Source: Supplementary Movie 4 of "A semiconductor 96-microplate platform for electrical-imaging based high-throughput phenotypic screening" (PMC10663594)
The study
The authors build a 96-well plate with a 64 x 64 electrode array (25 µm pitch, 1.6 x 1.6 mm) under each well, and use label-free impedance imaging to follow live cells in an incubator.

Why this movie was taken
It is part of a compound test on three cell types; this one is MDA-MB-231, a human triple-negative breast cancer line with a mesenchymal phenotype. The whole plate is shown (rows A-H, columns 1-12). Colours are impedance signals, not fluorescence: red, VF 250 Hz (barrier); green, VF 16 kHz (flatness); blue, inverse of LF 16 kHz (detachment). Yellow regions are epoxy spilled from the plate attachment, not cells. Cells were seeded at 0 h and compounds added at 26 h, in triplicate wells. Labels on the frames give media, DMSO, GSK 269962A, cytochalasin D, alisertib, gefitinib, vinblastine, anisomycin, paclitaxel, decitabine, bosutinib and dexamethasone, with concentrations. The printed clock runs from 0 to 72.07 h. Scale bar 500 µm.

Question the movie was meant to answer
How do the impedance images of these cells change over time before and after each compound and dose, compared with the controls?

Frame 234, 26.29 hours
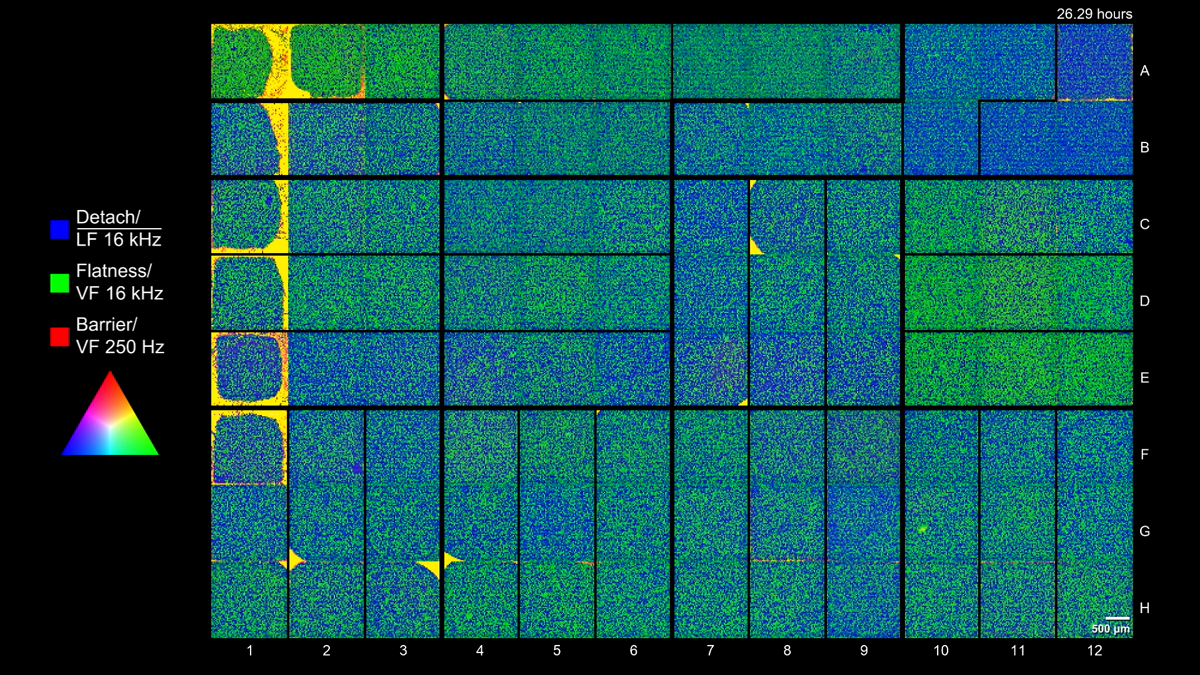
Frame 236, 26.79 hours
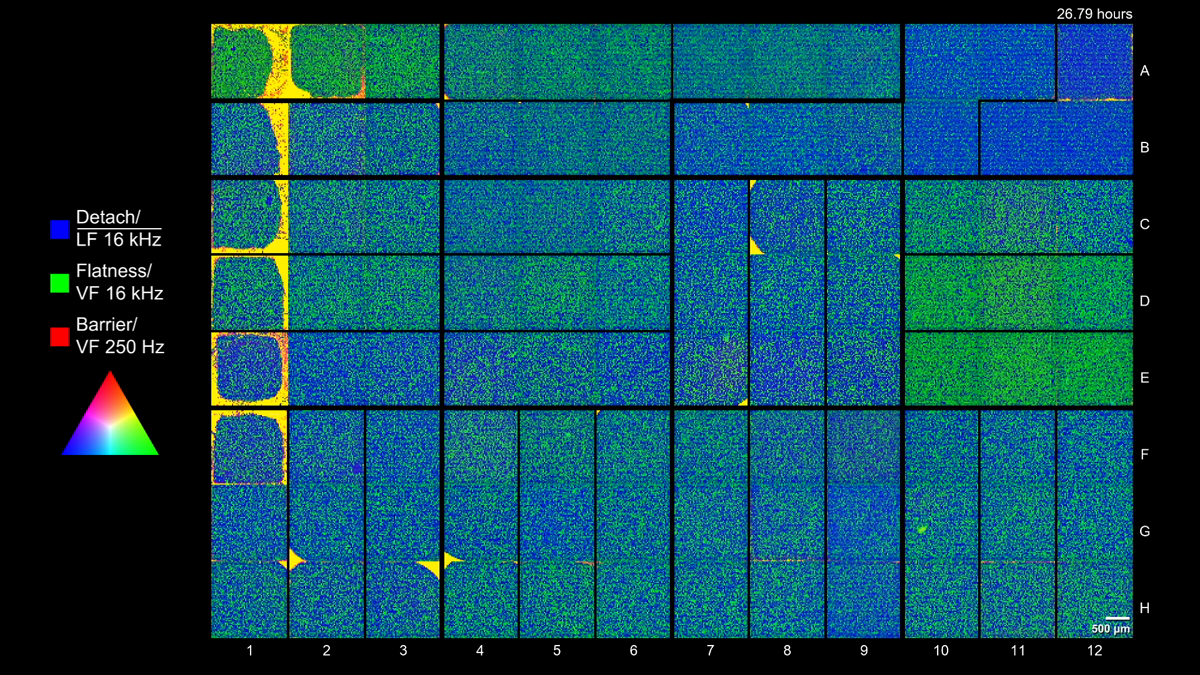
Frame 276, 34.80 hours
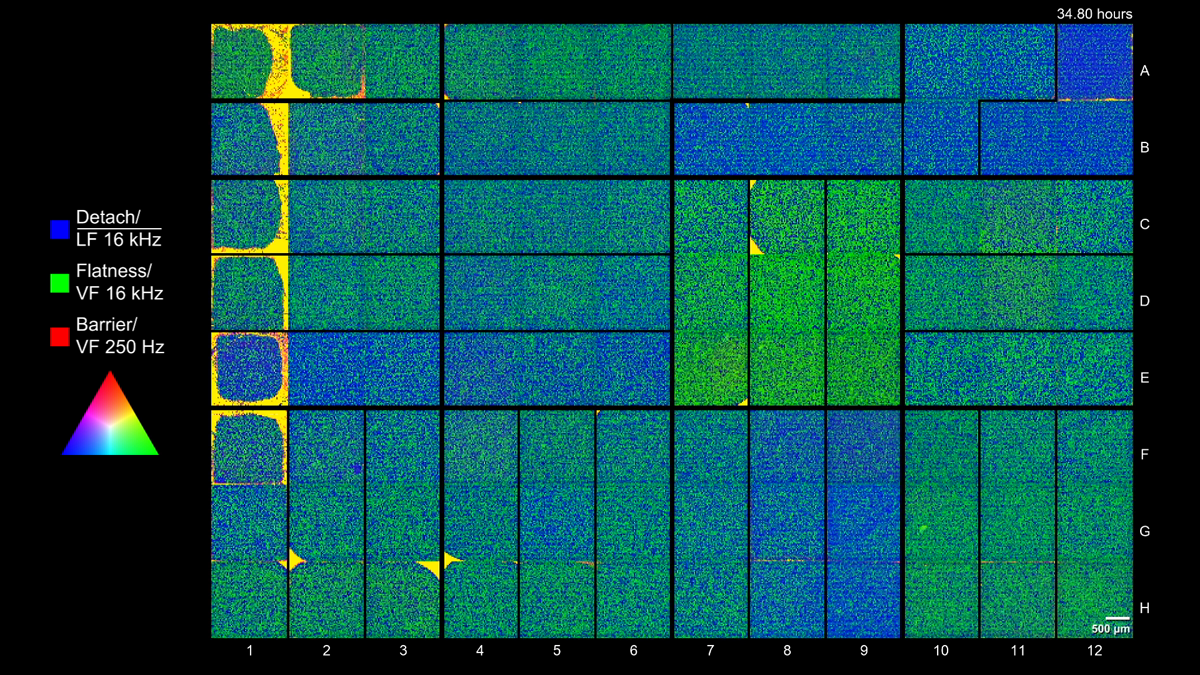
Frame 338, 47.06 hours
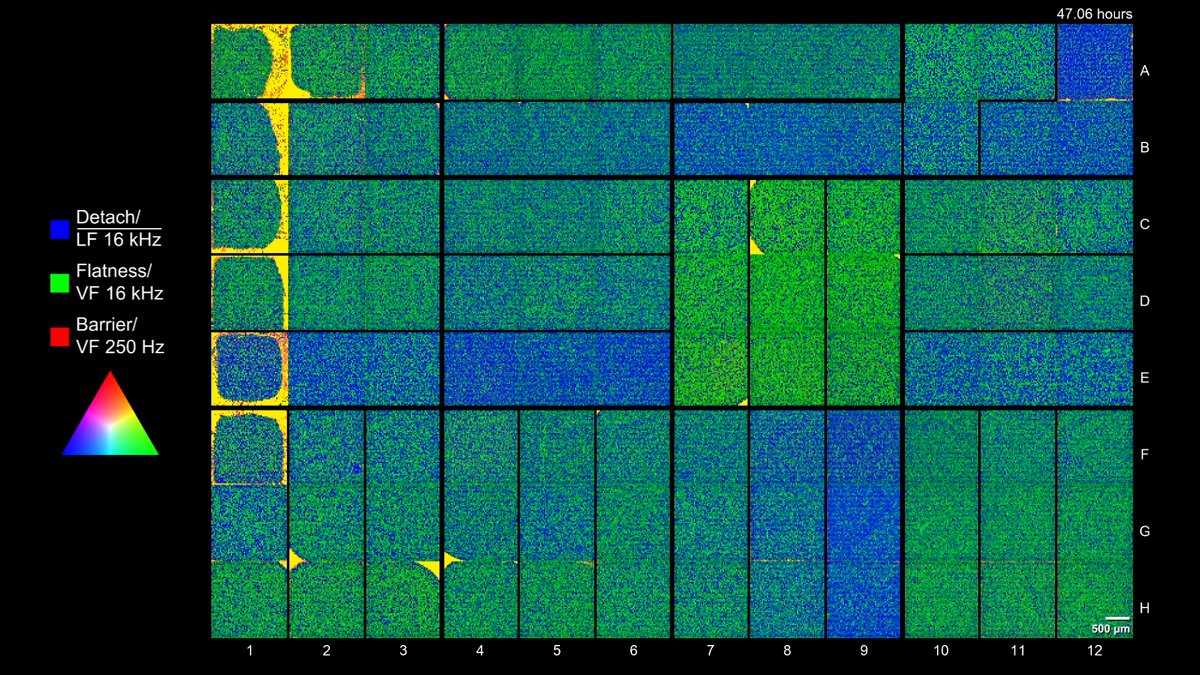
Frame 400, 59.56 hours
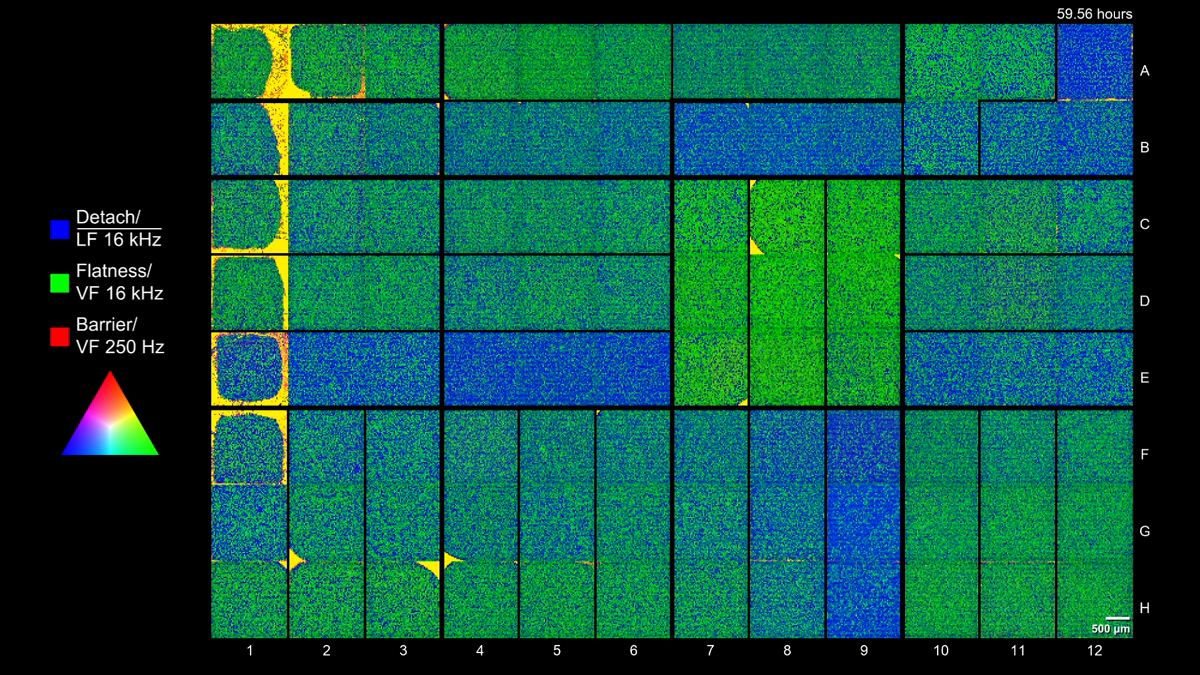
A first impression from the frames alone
Cytochalasin D recovery is not ordered by dose: 1 µM cells respread, 0.2 µM cells stay depleted. Seen: acute loss is faster at 1-2 µM than at 0.2 µM, as expected. From about 31-35 h the 1 µM wells respread and reach their pre-dose level by about 60 h, B11-B12 recover partly, and B7-B9 stay low to 72 h. B10 adjoins B9, so row alone does not explain it. Established: drug clearance should free the lowest dose first. Inference: strong disruption may trigger compensation that partial disruption does not, for example G-actin/MRTF-SRF control of actin and adhesion genes. A dispensing or labelling error is the main rival.

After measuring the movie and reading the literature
Higher cytochalasin doses rebound electrically but cells stay still
In breast cancer cells given an actin-blocking drug, the electrical signal drops at every dose, then climbs back in 3 of 3 wells at 1 µM, partly in 2 of 3 at 2 µM and in 0 of 3 at 0.2 µM; the rebounding wells stay almost motionless, so motility has not recovered, and the paper's own supplement already plots this pattern.

First, what could not be tested: there is one MDA-MB-231 plate, three wells per dose, and no measure of remaining drug, nuclei, actin or cell number. Any cause is inference.

Cytochalasin D caps actin filaments, so cells should retract and stop moving. Acutely they do: green signal (VF 16 kHz) falls 22-24 % at 0.2 µM and 32-45 % at 1-2 µM, with DMSO nearly unchanged. Then the order breaks. Three of three 1 µM wells regain the pre-dose level between 56 and 65 h. Two of three 2 µM wells recover partly (-6, -13 %); the third, A12, which the first reader omitted, ends at -42 %. None of three 0.2 µM wells rebounds (-21 to -24 %). Inverse LF agrees. The observation is confirmed with that correction.

"Recovery" is too strong. In all six 1-2 µM wells the pattern over about 2 h is nearly frozen at the end (0.95-0.99, against 0.82-0.84 in two DMSO wells), and the unnormalised change is also lowest at 2 µM, then 1 µM, 0.2 µM and DMSO. Motility has not returned. Persistent drug action is the simplest reason but was not measured; lasting damage would look alike. Evidence against reading too much into motion: DMSO wells also slow, most dexamethasone wells have an unnormalised change as low as at 1 µM, and 0.2 µM lies within the range of other treatments.

Two other cell types on the same layout do not repeat the effect (0 of 2). A column gradient within the 1-2 µM block partly confounds dose with position, although B10 and B7-B9 began alike.

The source paper already contains the finding. Supplementary Fig. 10 plots the separation in VF, LF and confluence, with motility lowest at 1-2 µM, and the Supplementary Results state an immediate decrease at >=0.2 µM and a later increase at >=1 µM. It gives no mechanism and does not mention A12. Fig. 5 shows only MDCK with other drugs.

Favoured, inferred: cells re-flatten while unable to move, perhaps enlarged by blocked cytokinesis, as with 2 µM cytochalasin B in melanoma (PMC12296178). Against enlargement, spatial autocorrelation did not change, and early in-place growth is not shown. MRTF-SRF compensation is untested; a dispensing error is less likely but open.

Deciding test: a randomised repeat with nuclear and phalloidin staining at 48 h and a washout arm. If 1 µM cells are not flatter or multinucleated relative to 0.2 µM, the favoured reading falls. As a discovery it scores low: real, but already plotted and stated.

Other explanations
1) Dispensing or label error, about 15 %. Against: acute loss separates 0.2 µM (-22 to -24 %) from 1-2 µM (-32 to -45 %) with no overlap, 3 against 6 wells; motion order 0.2 > 1 > 2 µM; 0.2 µM is the weakest dose in MDCK. For: one plate, no dispensing records, A12 discordant; acute loss does not separate 1 from 2 µM, only motion does.
2) Drug clearance with functional recovery, about 5 %. Against: near-immobility to the end in 6 of 6 wells at 1-2 µM. Drug loss itself was not measured.
3) MRTF-SRF or other transcriptional compensation of attachment while motility stays blocked, about 15-20 %; can coexist with the best explanation. For: rise over hours; cytochalasin D activates MRTF (established knowledge). Against: no expression data; absent in 2 of 2 other cell types.
4) Position or density, about 15 % as a contributor. For: A10 and A11 denser before dosing; end level falls A10 > A11 > A12 and B10 > B11 > B12, and since 2 µM sits at the outer columns, dose and column are partly confounded. Against: B10 and B7-B9 start alike (115-122 green) and end at 118 against 90-92.
5) Cell loss, about 10 %. For: at 0.2 µM paper confluence falls to about 47 %; A12 could be static because few cells remain. Against: at 0.2 µM the wells remain the most mobile of the three doses.

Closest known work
PMC10663594 (source; opened): nearest known; same wells, same non-ordered rebound, plotted and briefly stated. Left as new: the per-well view, the discordant A12, and pointing out that rebound and low motion occur together.
PMC12296178 (opened): nearest outside paper; cytochalasin B and D dose series in Hs578T breast cancer and MV3 melanoma. Same: µM doses, migration loss, large flattened multinucleated MV3 cells at 2 µM cytochalasin B. Differs: no impedance time course, no low-dose deficit with high-dose rebound.
PMC4355409 (passages opened): cytochalasin D shrinks MDA-MB-231 cells; 10-200 µM, 12 h or overnight; no rebound.
PMC3675542 (passages opened): resistance and fluctuations fall in endothelial cells at 3 µM cytochalasin D and rise on drug removal; one dose, no rebound in drug.
PMC554097 (passages opened): 2 µM cytochalasin gives binucleate fibroblasts; no impedance.
PMC7309086 (not opened): cytochalasin B dose and impedance fluctuations in HUVEC.
PMC4963197, PMC6249979 (not opened): MRTF mechanism only.

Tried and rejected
Fixed electrode pattern behind high correlation: rejected. Contrast inflation behind high correlation at 1 µM: partly real (SD 35-41 -> 54-57), but the unnormalised change also falls, from 28-33 to 12-13. Motion loss as specific to cytochalasin: not supported; 8 of 9 dexamethasone wells and 3 of 3 bosutinib 10 µM wells have similar or lower unnormalised change than 1 µM. Cell enlargement by spatial autocorrelation: no change found; the measure was not shown able to detect enlargement, so it counts as no support. Outward growth from early foci: too few foci at the threshold used in 2 µM wells. Growth strictly in place over 31-71 h: not supported, correlation 0.22-0.33. Row artefact: B10 against B9 rejects row alone; a column effect inside the 1-2 µM block is not rejected.

